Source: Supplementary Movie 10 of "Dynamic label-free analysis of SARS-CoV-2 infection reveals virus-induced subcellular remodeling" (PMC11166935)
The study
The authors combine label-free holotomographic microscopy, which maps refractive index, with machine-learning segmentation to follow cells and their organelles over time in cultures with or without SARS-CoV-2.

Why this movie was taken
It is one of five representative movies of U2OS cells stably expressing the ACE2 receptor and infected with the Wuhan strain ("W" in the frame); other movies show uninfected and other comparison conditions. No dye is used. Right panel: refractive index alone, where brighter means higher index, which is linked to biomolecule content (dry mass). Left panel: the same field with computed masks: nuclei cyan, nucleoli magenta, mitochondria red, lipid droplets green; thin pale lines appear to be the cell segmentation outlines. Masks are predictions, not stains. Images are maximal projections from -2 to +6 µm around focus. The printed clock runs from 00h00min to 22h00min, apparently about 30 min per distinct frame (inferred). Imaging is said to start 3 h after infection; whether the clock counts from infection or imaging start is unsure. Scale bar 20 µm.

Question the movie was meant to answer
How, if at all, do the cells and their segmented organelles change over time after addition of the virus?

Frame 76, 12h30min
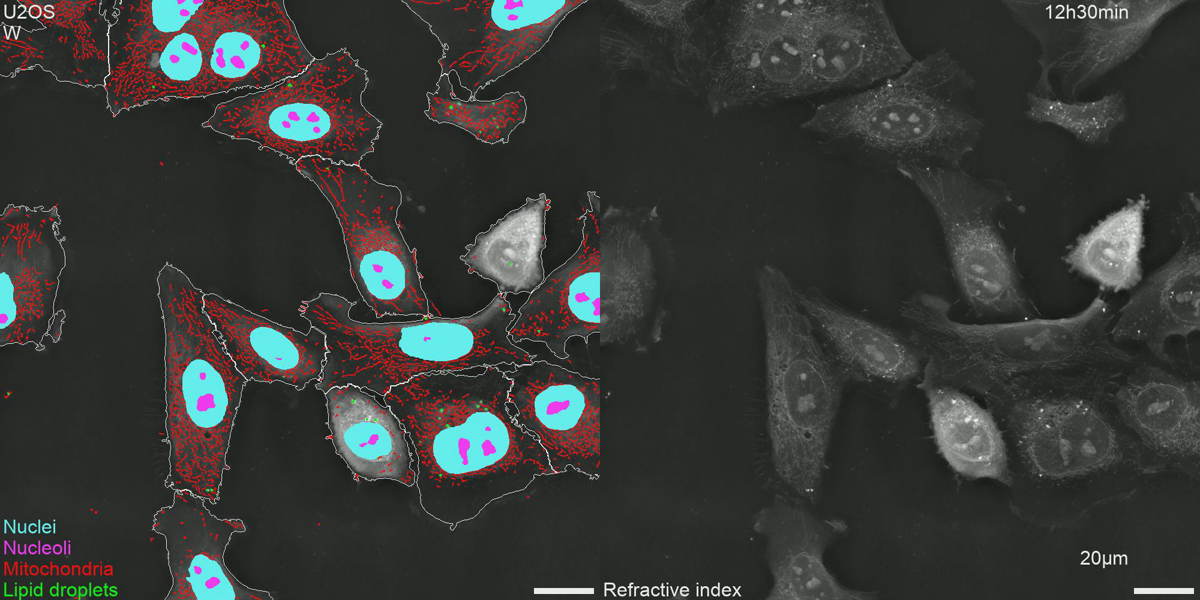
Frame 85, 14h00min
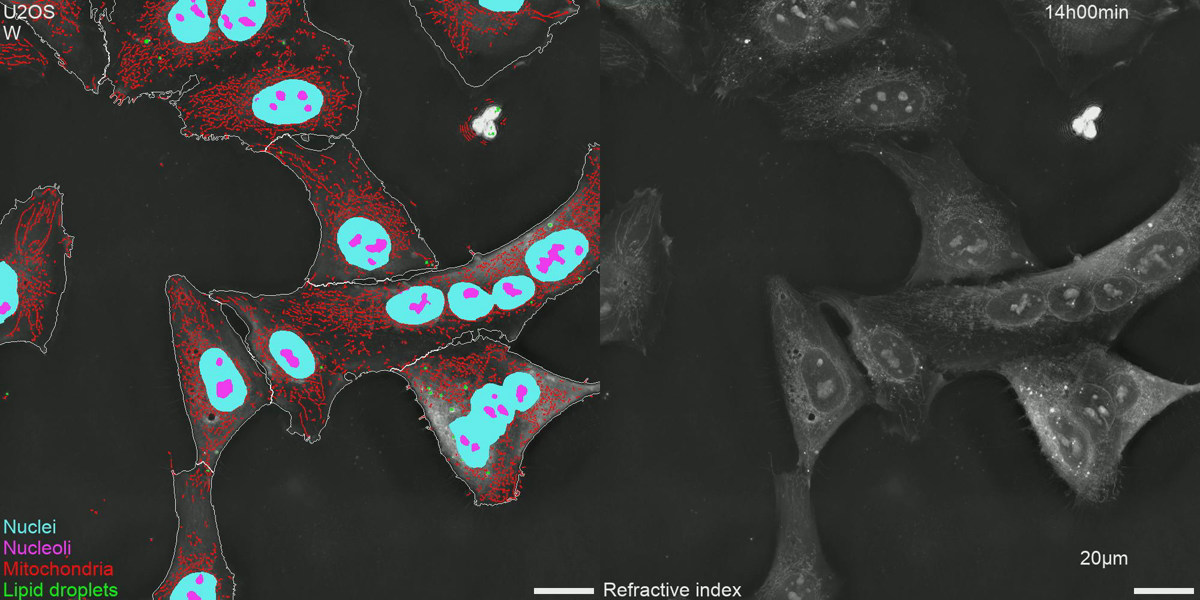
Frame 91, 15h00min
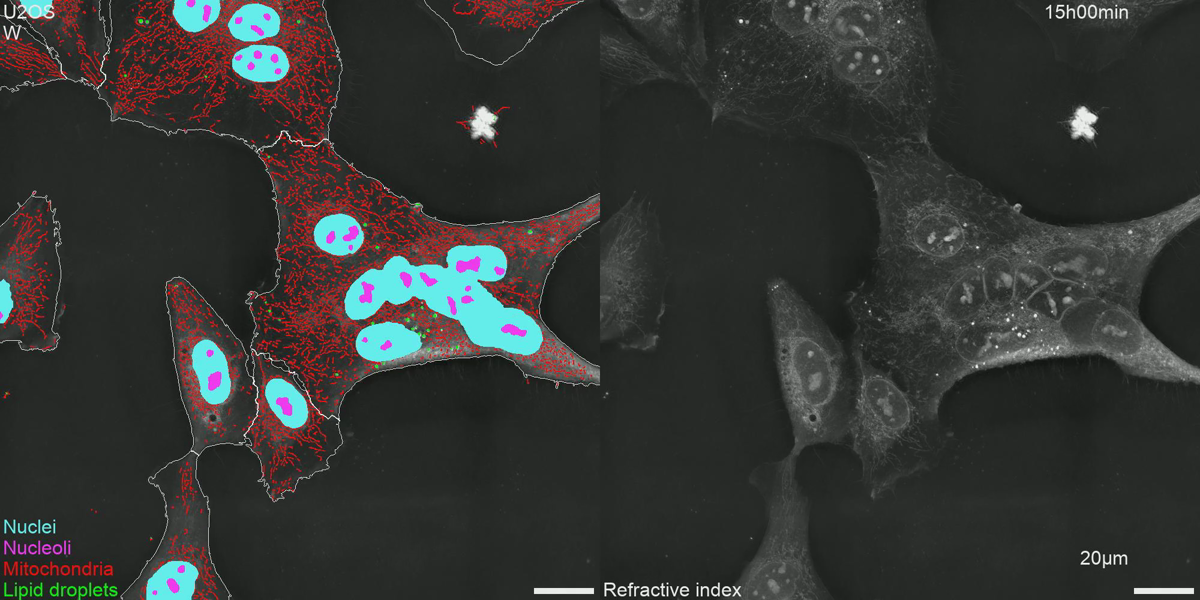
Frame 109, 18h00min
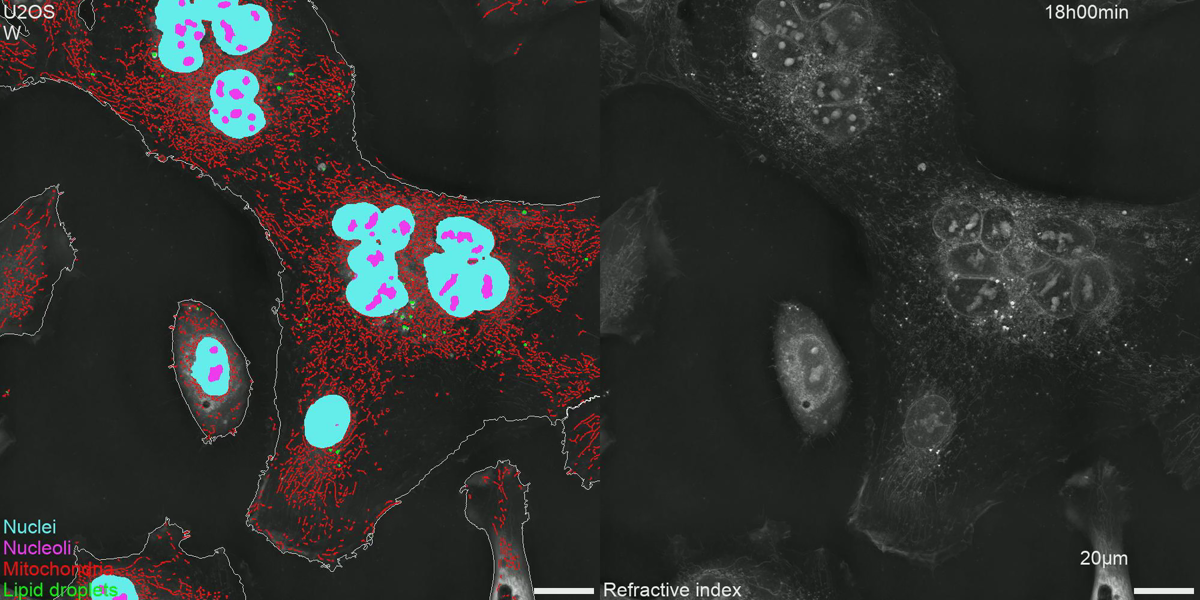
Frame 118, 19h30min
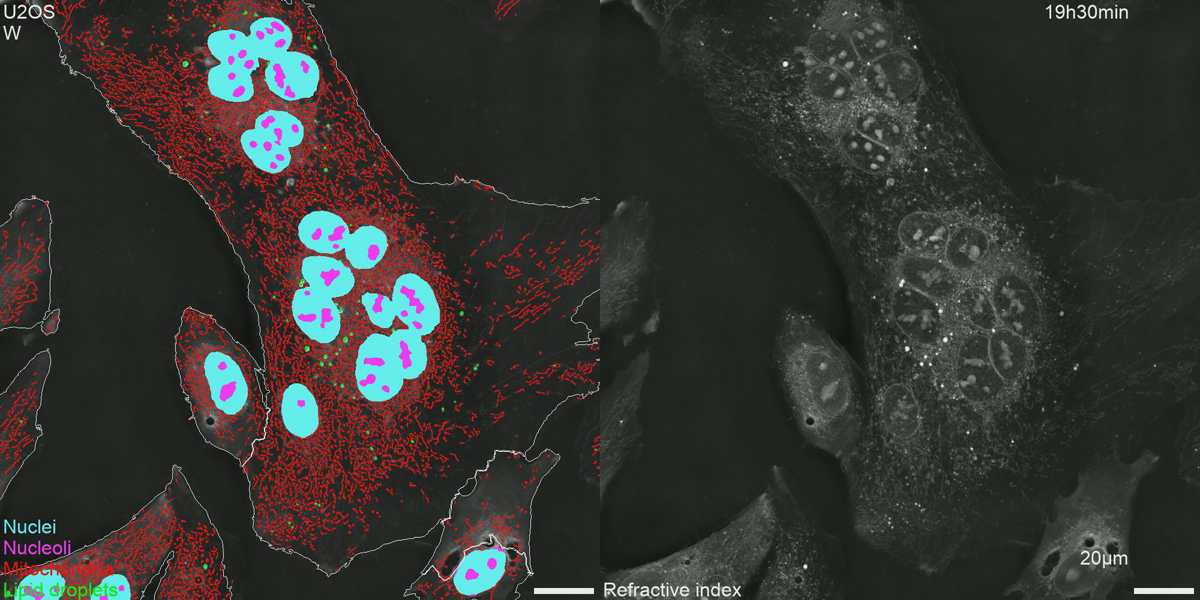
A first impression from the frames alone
Cells repeatedly become dense and contracted shortly before they join the syncytium. Frames: the right-hand cell is dense at 12h30-13h00 before the band appears at 13h30. The droplet cell is dense at 12h30-13h30 and shares a body by 14h00. The three-nucleus body is dense at 14h00 and joined at 15h00. The small cell is dense at 17h30 and flat and continuous at 18h00. The vacuole-bearing cell is a compact lens from about 16h30 and recruited at 21h00. Inference: contraction may accompany or favour fusion, or dense cytoplasm may simply dilute into a thinner body once a pore opens. Counter-evidence: earlier cells also contracted without fusing, and the lead time varies.

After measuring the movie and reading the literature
No consistent contraction before cells join a syncytium
In this movie only two of eight cells were compact and bright in the last image before merging into the giant cell, while six merged flat, so compaction is not a regular step before fusion, although a weak link cannot be ruled out.

The decisive tests, a cytoplasmic dye to time the pore and myosin inhibition, cannot be run on this movie. What can be tested is whether cells are compact before they join, and whether more so than cells that do not.

The bright, compact episodes are real. Of eight single-cell entries with a clear order, two were dense in their last separate frame and six were flat. The right-hand cell reads 132 and 121 against 30-45 for ordinary neighbours. The droplet-bearing cell jumps from 25 to 107 while its area falls from 1369 to 622 um2, and joins within two hours, already declining.

Other named cases do not fit. The vacuole-bearing cell peaks at 18h00 (73), is back to 38 by 19h30, and joins only at 21h00, having relaxed against the syncytium. The small cell is dense at 17h30, an hour after the printed outline stops separating it. The three-nucleus body is itself a fresh fusion product. Five cells the list omitted joined at 31-45.

A wider look, up to 2.5 hours before joining, is less one-sided. Above 1.8 times the frame median, 2 of 8 joiners qualify, against 5 of 30 earlier windows in this movie and 4 of 81 in an uninfected movie. Above 1.5 times, 4 of 8 qualify, against 7 of 30 and 9 of 81. Joiners are not detectably different from the same movie, but at the looser threshold they exceed the uninfected one (p 0.014). The control tracks lose dense cells, so their rates are too low, and eight events are few. I therefore reject a regular step, not a moderate tendency.

Elsewhere, in one fusion sequence of Syncytin-1 Movie 17, dense daughters spread before joining and a dense spindle cell stays separate. In Wuhan Movie 8 a dense body rests on a binucleate cell for over two hours and then appears as separate cells.

The simplest reading is ordinary retraction, rounding and post-mitotic spreading, some of it near a fusion. That cause is inferred. Outlines are model predictions, sampling is 30 min, and projected brightness also reflects thickness.

The source paper's passages and figures I opened do not describe or plot this. The nearest result is local: retraction of single spike clusters before pore dilation in U2OS co-cultures (PMC8104966). RhoA/ROCK actin bundles at junctions block spike fusion (PMC11820142), which argues against a simple pro-fusion role for contractility.

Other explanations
1. Contraction precedes and favours fusion in some cells, or both share a cause such as infection or a recent division (about 20%). For: R, D; the 1.5x comparison with Movie 1. Against: six flat entries, V's relaxation, no detectable excess over the same movie.
2. Contraction follows or accompanies fusion as a mechanical readjustment (about 15%). For: S retracts an hour after outline loss; T is bright just after forming. Against: the band stays at 30-34, and the Movie 17 product spreads without brightening.
3. Display, focus or segmentation artefact (about 5%). Against: neighbours in the same frame stay at 30-45 while D and R exceed 100, and D's outline shrinks. Frame-wide offset jumps occur at frames 7-19 and 49, outside the claimed interval.
4. Dilution of a compact cell into a larger thin body can explain the loss of brightness on joining (plausible for R). It does not compete with the others and was not tested.

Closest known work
PMC8104966 (opened, passages) is nearest: in spike/ACE2 U2OS co-cultures, most but not all fusion-pore dilations follow retraction of an individual spike cluster towards the interior of the ACE2 cell; the authors suggest actomyosin force, and blocking actin polymerisation blocks fusion. Same: U2OS, spike, retraction near fusion. Differs: a local synapse, not whole-cell contraction over 0.5-2 h.
PMC11820142 (opened, passages): IL-1beta via RhoA/ROCK builds junctional actin bundles that block spike fusion; ROCK inhibition restores it. Same: contractility machinery. Differs: opposes fusion, and does not follow cell shape beforehand.
PMC10507024 (abstract only): heparan sulfate and synapse-like contacts.
Searches returned no paper reporting whole-cell contraction before syncytium entry. What would be left as new is that whole-cell step, and the counts here do not establish it.

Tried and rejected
Outline flood fill leaked for every cell and was discarded. A foreground-restricted version was used only for D to 12h30, R at 12h00-12h30 and V at selected times; regions above 2500 um2 are merges, and S and U areas are unreliable. The lower-right vacuole cell was viewed but lies under the scale-bar text and was not measured. Frame-wide gain change was rejected because neighbours stay level. Automatic control tracks are biased low for dense cells; joiners were placed by hand, so the comparison is not fully matched. Tests that cannot be run on these files: matched non-fusing contacts at higher time resolution, myosin inhibition, cytoplasmic dye mixing.

